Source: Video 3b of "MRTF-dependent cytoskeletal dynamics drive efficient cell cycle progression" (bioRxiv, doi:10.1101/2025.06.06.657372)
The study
The authors use SV40-immortalised mouse embryonic fibroblasts that lack MRTF-A and carry an Mrtfb gene that 4-hydroxytamoxifen (4OHT) can delete. An added MRTF-A-HA gene with a linked GFP marker is switched on by doxycycline. They compare cell shape, movement and proliferation with and without these drugs.

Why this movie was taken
It is the untreated member of a set (no 4OHT, no doxycycline), so the endogenous Mrtfb gene is not deleted and the MRTF-A transgene is not induced. The other members are 4OHT alone and 4OHT followed by doxycycline. This is the label-free phase channel, with no fluorescent marker; the GFP channel is a separate file. Single panel, Phasefocus Livecyte, 10x objective, 2 images per hour. The printed counter runs from 372 to 4309; its unit is not given, but minutes fit the frame rate. The video legend says 40 h and a figure legend says three days, so the stated length is unsure. No scale bar.

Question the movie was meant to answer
What are the shape, movement and number of untreated cells over time?

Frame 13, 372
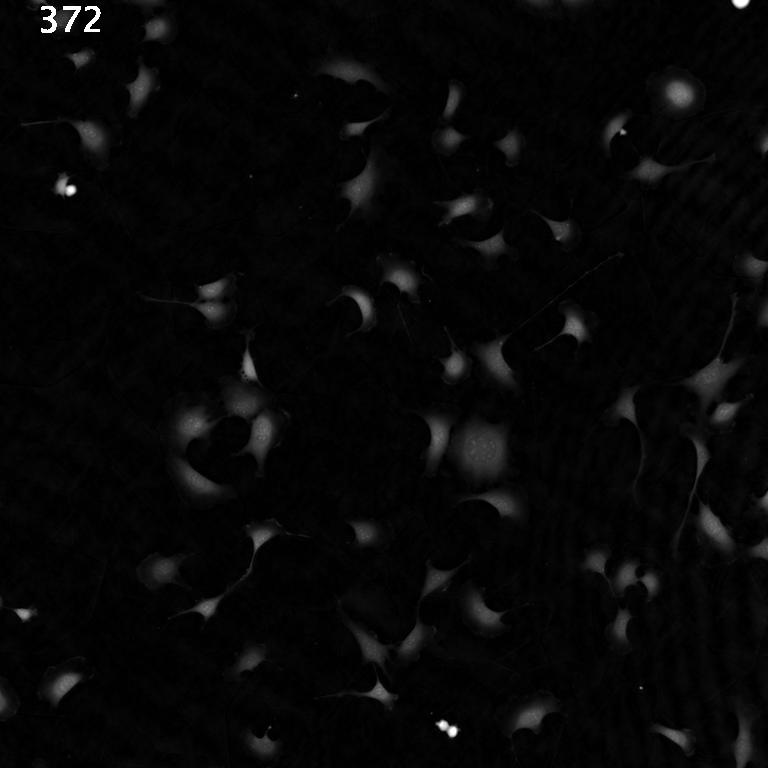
These are immortalised mouse embryonic fibroblasts living on MRTF-B alone: MRTF-A is missing and its transgene is off. From other work, MRTFs are held inactive by binding monomeric actin. When Rho signalling drives actin into filaments, freed MRTF accumulates in the nucleus and, with SRF, switches on genes for actin, myosin regulators and adhesion proteins. The cytoskeleton thus tunes its own supply of parts. SV40 large T antigen, the usual immortalising agent, disables p53 and Rb, so division brakes are probably weakened. This movie sets the baseline for shape, movement and proliferation against which MRTF-B deletion and MRTF-A rescue are judged.

The culture is sparse, with several dozen cells mostly separated by open substrate, so they have room to migrate and divide. Most are attached and polarised: many form crescents with a broad convex margin, probably the leading lamella, and a concave rear, while others trail tails several cell bodies long, suggesting slow rear detachment. One very large, flat cell contains several dense spots, probably nucleoli, and may be polyploid. Phase signal follows thickness and dry mass, so the few compact, intense bodies, some paired, are rounded cells, either dividing or dying. A single frame cannot settle that, nor show movement.

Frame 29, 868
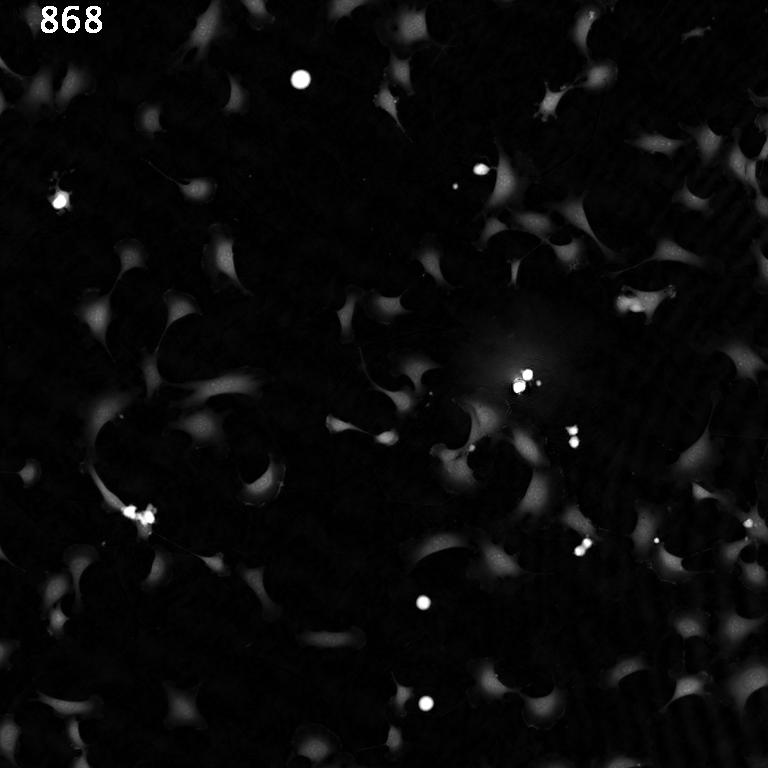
These fibroblasts are proliferating and migrating with MRTF-B as their only MRTF. Over roughly eight hours (if the counter is in minutes), visibly more cells occupy the substrate. Smooth compact spheres and tight doublets keep appearing at new sites and are gone within an hour or two. This fits mitotic rounding, when cortical actomyosin contracts and adhesions shrink, followed by cleavage and respreading. One pair near the centre is moving apart, still joined by a thin strand, probably daughters crawling away. Interphase cells keep the crescent or tailed form while typically crawling about a quarter of a cell width per half hour, so polarity persists during migration.

The giant flat cell is an unusually large sphere from clock 496 to 558, then irregular bright fragments by 589. That supports polyploidy and suggests a failed mitosis ending in death, though some progeny may have survived. Ragged clusters elsewhere can recover: a sphere left of centre at 682 is ragged at 713 and flat, spread cells by 744, as expected of surface blebbing during mitotic exit. Growth outpaces visible loss.

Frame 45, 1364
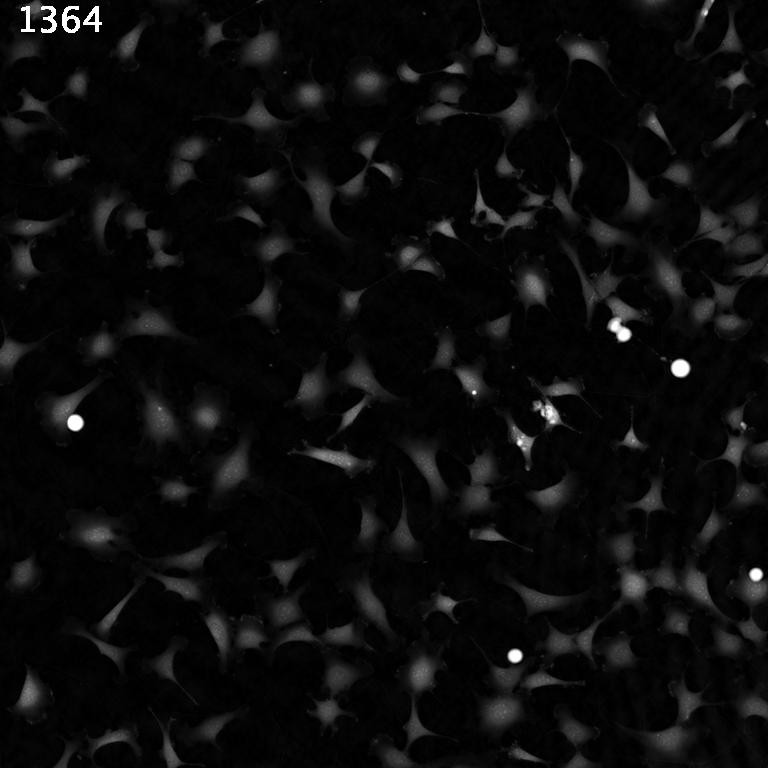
The population keeps expanding, and the fibroblasts have filled much of the open substrate, including the side that was sparse eight hours ago. Perhaps half again as many cells are now present, mostly through division, though migration into the field may contribute. Smooth spheres still come and go, and one short rod near clock 1023 fits a cell elongating in anaphase or early cleavage. Rounding, cleavage and respreading therefore continue with MRTF-B as the only MRTF.

Crowding probably explains a shift in shape: broad crescents are less prominent, and more cells are spindles or stars with several concave edges. In other fibroblasts, contact locally suppresses protrusion through Rho-family GTPases, so cells repolarise toward free space. Gaps remain between them, so this is not yet a confluent sheet.

The bright pair with fragments near the centre persisted for hours without respreading, which indicates death rather than division. Its debris now appears to sit on spread neighbours, stuck there or possibly being engulfed.

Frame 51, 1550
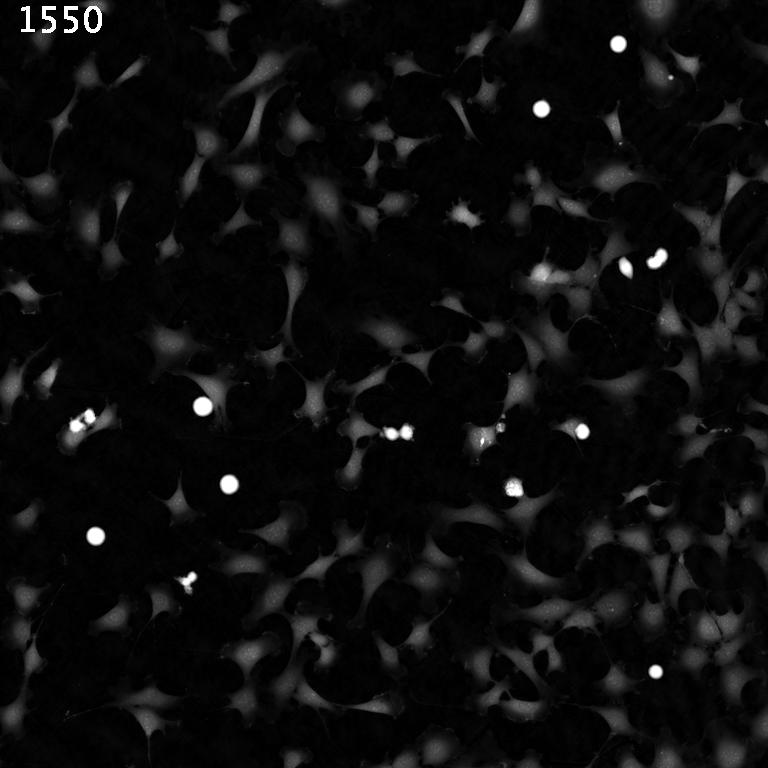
These fibroblasts are in a busy round of division, and the mitotic sequence now resolves: one cell is a smooth sphere at clock 1426 and 1457, a doublet at 1488 and largely spread by 1519. Several others go from sphere to doublet within one frame, including the central pair now. Cleavage and early respreading thus take roughly half an hour each if the counter is in minutes. More rounded cells and doublets are present than three hours ago; that could be chance or partial synchrony.

Some dividing cells pass briefly through a lumpy, bright stage before flattening, probably cortical blebbing as contractility falls and adhesions rebuild. Left of the centre, a sphere at 1426 is two-lobed at 1457, ragged at 1488 and two spread cells by 1519, so a ragged outline alone does not mean death.

The long-lived central debris never flattens and still fits death. A dense body within it turns ragged by 1488 and a compact cell lies beside it at 1550, so that cell's fate is unclear. Interphase cells remain crescents, spindles and stars, shifting position while gaps persist.

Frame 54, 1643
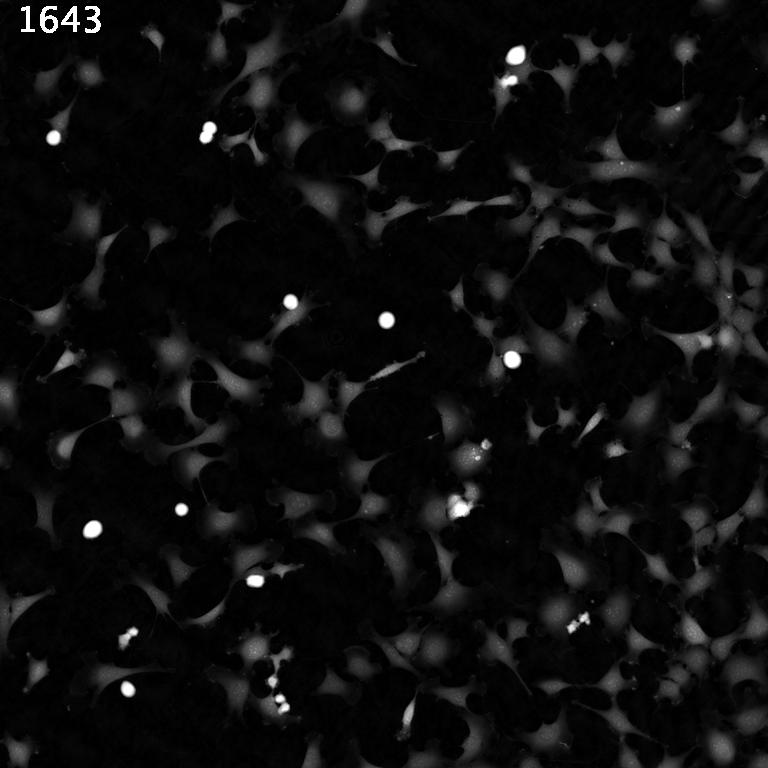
These fibroblasts complete further divisions, and with MRTF-B as their only MRTF they pass from cleavage to separate, motile daughters. The central doublet flattens into a dumbbell by clock 1581. By 1612 only a thin strand joins the daughters, and by 1643 they lie apart with just a short remnant near one of them. The strand is probably a stretched intercellular bridge; daughter traction may help break it, though abscission itself is not resolved. A sphere to the lower left of that pair is intact at 1581, becomes two spreading cells by 1612, and a thread links the separated daughters at 1643. Respreading and separation thus take one to two hours if the counter is in minutes.

Not every rounded cell follows that schedule. One large sphere near the left edge elongates and then becomes compact again without visibly dividing, which may be a prolonged mitosis. The rounded cell near the central debris is a sphere at 1581, two-lobed at 1612 and unequal dense lobes at 1643; slow respreading, abnormal division or death all remain possible. The debris moves with its spread host, so it is attached to or inside that cell.

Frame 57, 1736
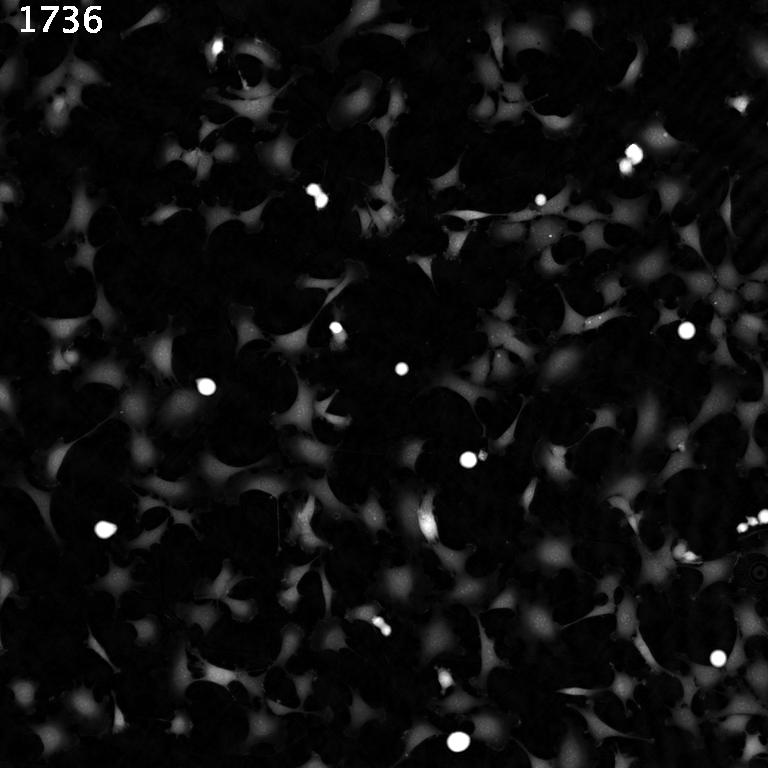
These fibroblasts keep cycling, and respreading after mitosis can be slow. The lobed cell beside the central debris stays dense at clock 1674, flattens to a polygon by 1705 and becomes a thick spindle by 1736, so it survived. No sister was clearly seen, so failed cytokinesis is possible but unproven.

The debris-carrying host has itself rounded up by 1705, probably entering mitosis, and remains a sphere at 1736. The main debris clump sits against its outer surface, which favours adhesion over complete engulfment.

Nearby, another sphere at 1674 is a doublet at 1705 and a thick, spreading pair by 1736, matching the earlier timing. By contrast, the large sphere near the left edge is still rounded, becoming oval and then slightly angular without splitting. This strengthens the case for prolonged mitosis, perhaps a checkpoint delay in a cell with abnormal chromosome number. Round cells that survive such delays still respread here with MRTF-B as their only MRTF.

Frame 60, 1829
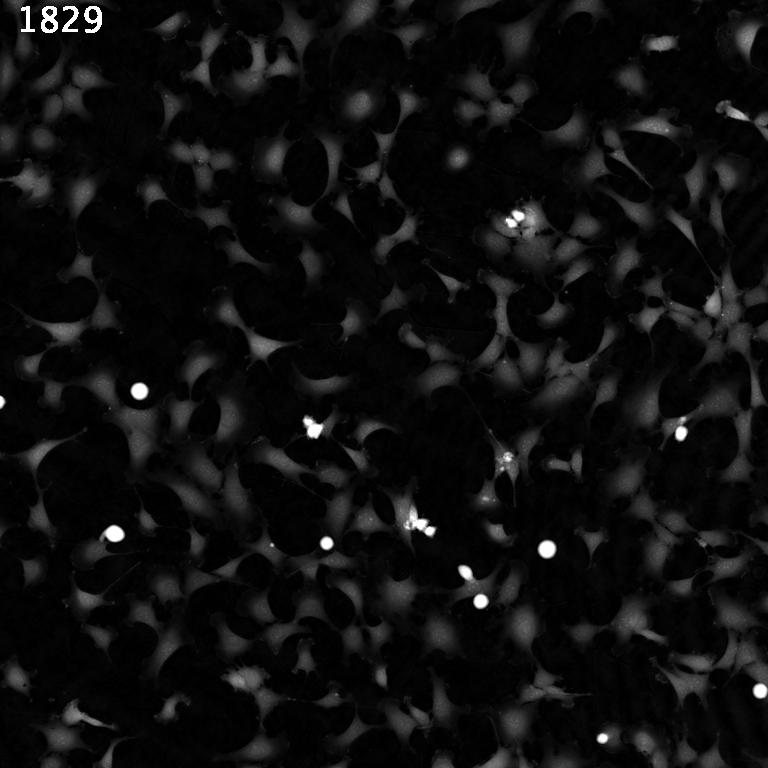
These fibroblasts keep dividing, and even the debris-carrying host completes division. Its sphere becomes a doublet at clock 1767, and by 1798 two spread cells lie there. The debris remains with one of them at 1829, so the dead material does not prevent cleavage and is passed on as if firmly attached, or perhaps now partly engulfed.

A rounded cell on the left side splits just as quickly, becoming a doublet at 1767 and flattening by 1798. The upper doublet gives way to two crescents with their concave sides facing each other across bare substrate. They are probably sisters repolarising in opposite directions, with contractile rears drawn in between them, so division also disperses the population.

The large sphere near the left edge still has not divided, further supporting mitotic delay. A small sphere near the centre respreads into a crescent without a visible partner; whether it skipped cleavage is unclear. In the upper right, a sphere gives way to dense lumps on spread cells, either slow respreading or death.

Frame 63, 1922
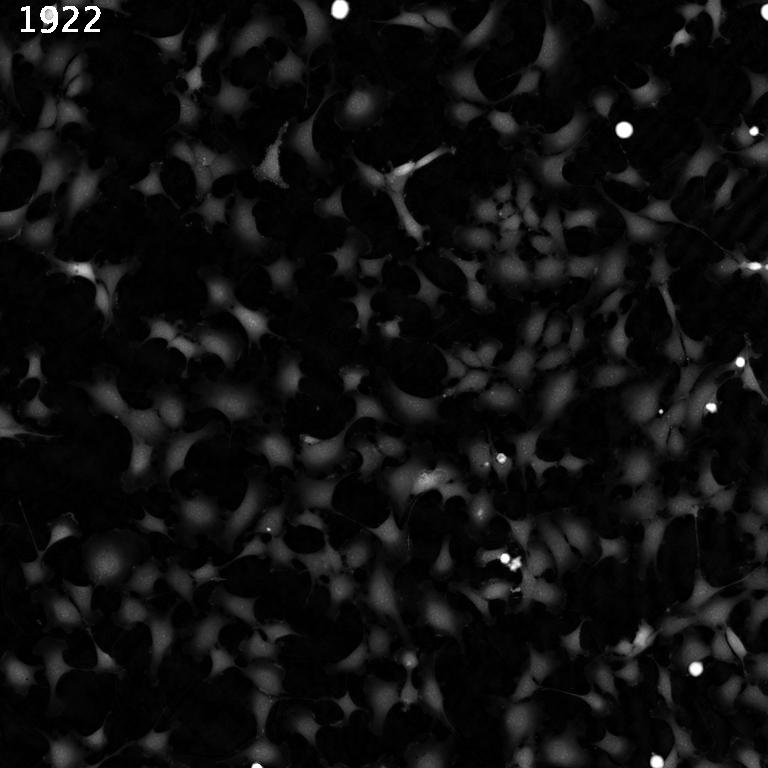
These fibroblasts keep dividing, but one rounded cell leaves mitosis without a visible partner. The cell near the left edge, probably the delayed one I have been following, turns lobed at clock 1860, is thick and spreading by 1891, and by 1922 appears as one unusually large, flat cell. Cortical blebbing followed by reattachment fits mitotic slippage or failed cytokinesis, which would leave it tetraploid; a sister lost among neighbours cannot be excluded, and DNA is not labelled. This may be how giant cells like the first one arise.

By contrast, the large sphere right of centre divides cleanly: a doublet at 1860, two respreading daughters face to face at 1891, then elongated neighbours at 1922. So the delay belongs to individual cells.

The dense lumps in the upper right have largely flattened into a cluster of spread cells, which favours slow respreading over death. New spheres elsewhere show that entry into mitosis continues with MRTF-B alone.

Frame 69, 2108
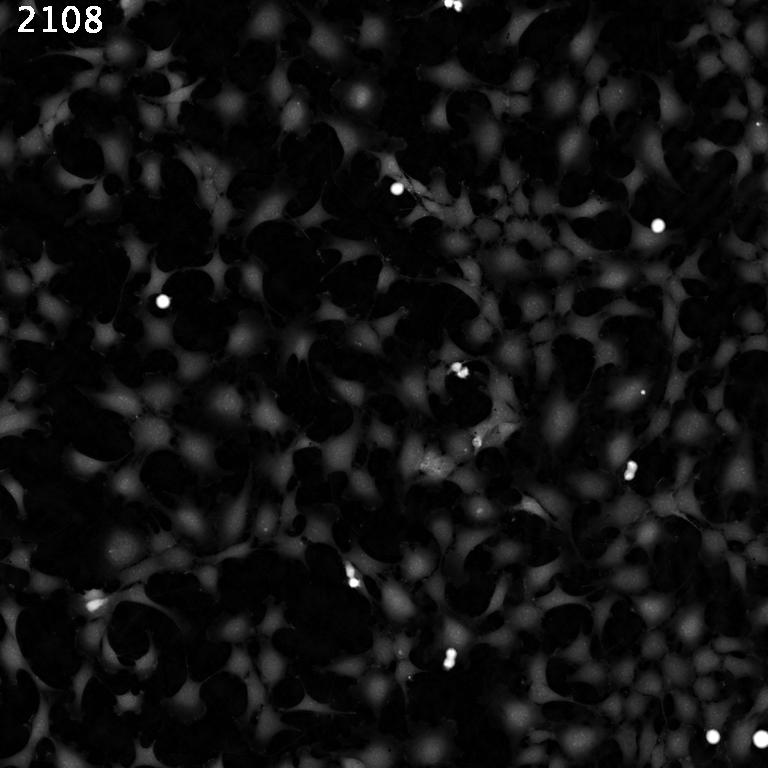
These fibroblasts are crowding themselves by division: the lower right now holds a packed patch of small polygonal cells, while the left keeps wide gaps bordered by crescents. Neighbours probably limit protrusion within the patch, though it is still not a continuous sheet. Typical displacement per half hour is also falling, to about half its value around clock 868.

The division timing repeats. A cell near the left edge is a sphere at clock 2046, a doublet at 2077 and respreading by 2108. The doublet at lower right of centre apparently comes from a cell that is thickened at 2046 and a compact spindle at 2077, so rounding and cleavage take about an hour. A ragged cluster near it at 1922 is flattening by 1953, again recovery rather than death.

The large flat cell that left mitosis at the left stays single, consistent with failed division. On the right, a thin strand joining two cells at 1922 has parted by 1953, leaving a tapering process on one of them, probably a retracting tail or broken bridge. The ring-like body near the centre persists and shifts with its spread host, so it remains attached or engulfed.

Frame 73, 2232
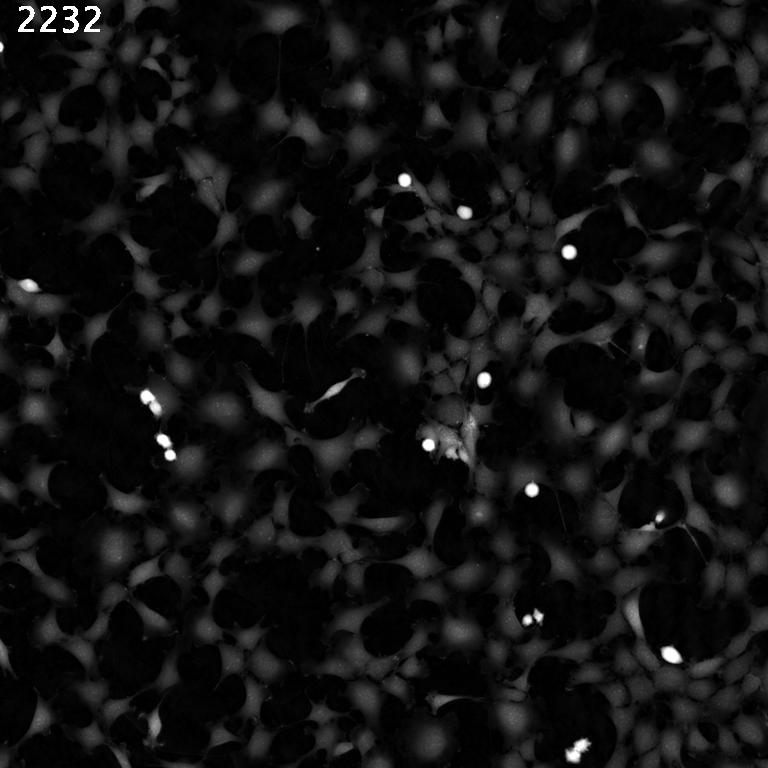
These fibroblasts continue to divide quickly on MRTF-B alone, and one division may have gone three ways. Right of centre, two large spheres appear by clock 2139 where broad, flat cells lay. By 2170 the upper is a clean doublet, but the lower has three similar lobes, which flatten by 2232, leaving only one compact piece visible at 2201. This could be a tripolar division, plausible if that large cell was polyploid with extra centrosomes, though strong blebbing around two daughters would look similar.

On the left, two adjacent cells round together by 2201 and both cleave by 2232. They could be sisters still in step from their last division, but round cells at this stage are no closer to one another than randomly chosen cells, so a chance pairing is as likely.

A long-tailed cell right of centre rounds between 2201 and 2232, with a fine thread lying nearby. This is probably its old tail or a retraction fibre, which in other cells keeps rounded cells anchored and guides respreading.

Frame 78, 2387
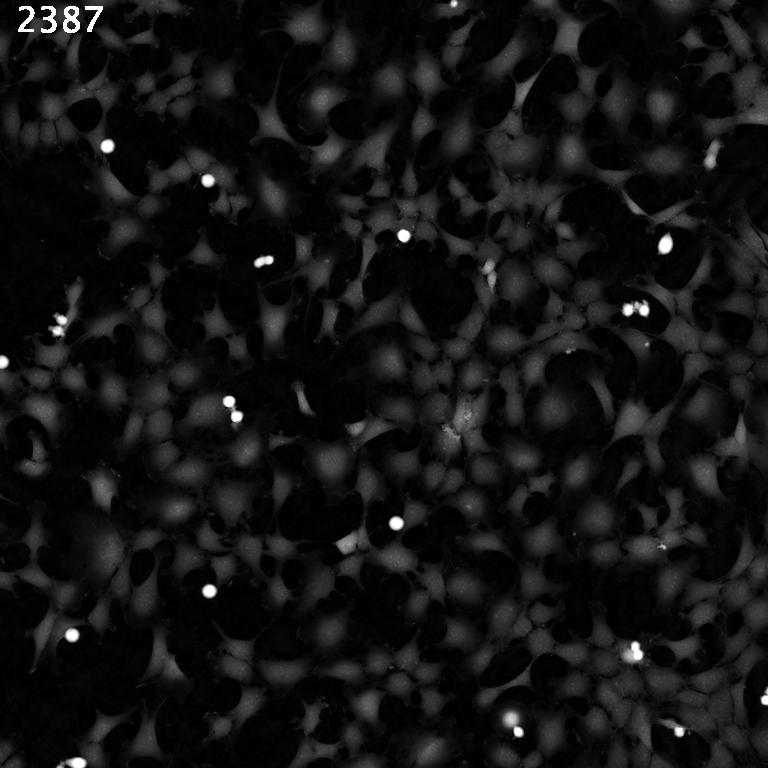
These fibroblasts keep dividing on MRTF-B alone, and one isolated cell shows how division and migration connect. The thick, bright spindle left of centre is a sphere by clock 2263 and a doublet by 2294. By 2387 two short, thick cells, probably its daughters, lie apart on the same open substrate, so polarity apparently returns within two hours if the counter is in minutes. The two cells that cleaved in step on the left are already largely flat by 2263.

Not every division is so quick or even. A large sphere at lower right stays round from 2263 to 2325, turns irregular, and by 2387 is a domed, spreading body beside a small compact one, suggesting unequal cleavage or daughters respreading at different rates. Another large sphere, at upper right, goes from intact at 2356 to several lobes at 2387; blebbing or multipolar division could explain it.

The long-tailed cell turned ragged, then flattened, again recovery rather than death. Meanwhile a gap has widened at the left edge, so migration still redistributes cells despite crowding.

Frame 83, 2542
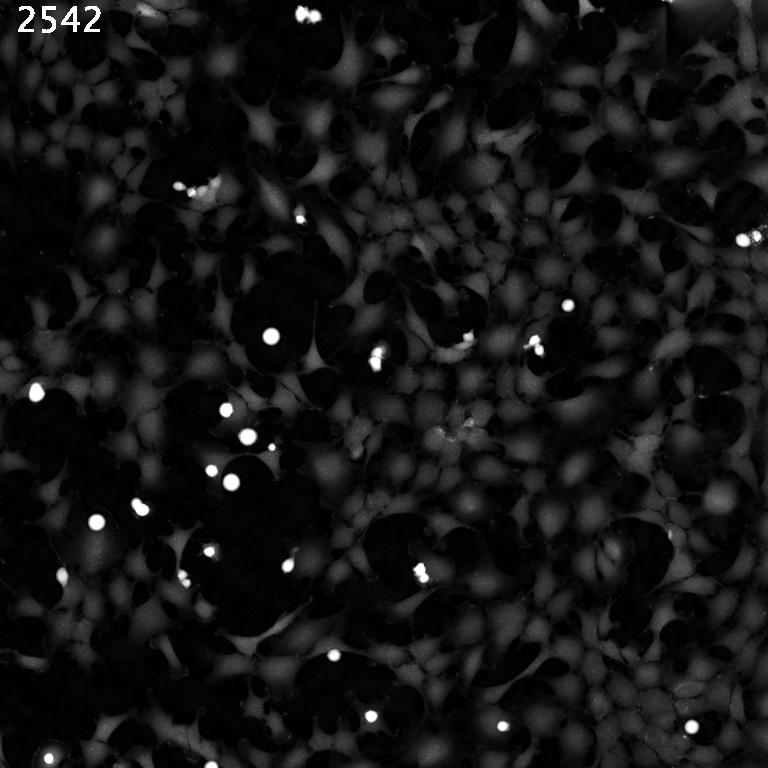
These fibroblasts have opened a large bare gap left of centre, where a nearly continuous patch of spread cells lay at clock 2387, and several compact spheres now border it. A burst of mitotic rounding probably contributes, since rounding withdraws cell area from the substrate. One large sphere at 2449 cleaves into a doublet by 2480, but the rest have not yet shown division, so some may be detaching.

Tension and migration probably widen the gap too. Two spindles are joined by a long, taut thread at 2480. It thins by 2511 and is gone by 2542, when the lower cell is a compact body with a short tail, as expected if contractile cortex recoils once an attachment gives way.

The debris host near the centre shows bright lobes at 2511 and is flatter by 2542, probably dividing again about 12 h after its last cleavage, if this is the same lineage. The small compact body beside the domed cell at lower right persists unspread, making mere slow respreading less likely and favouring a nonviable fragment or dead cell.

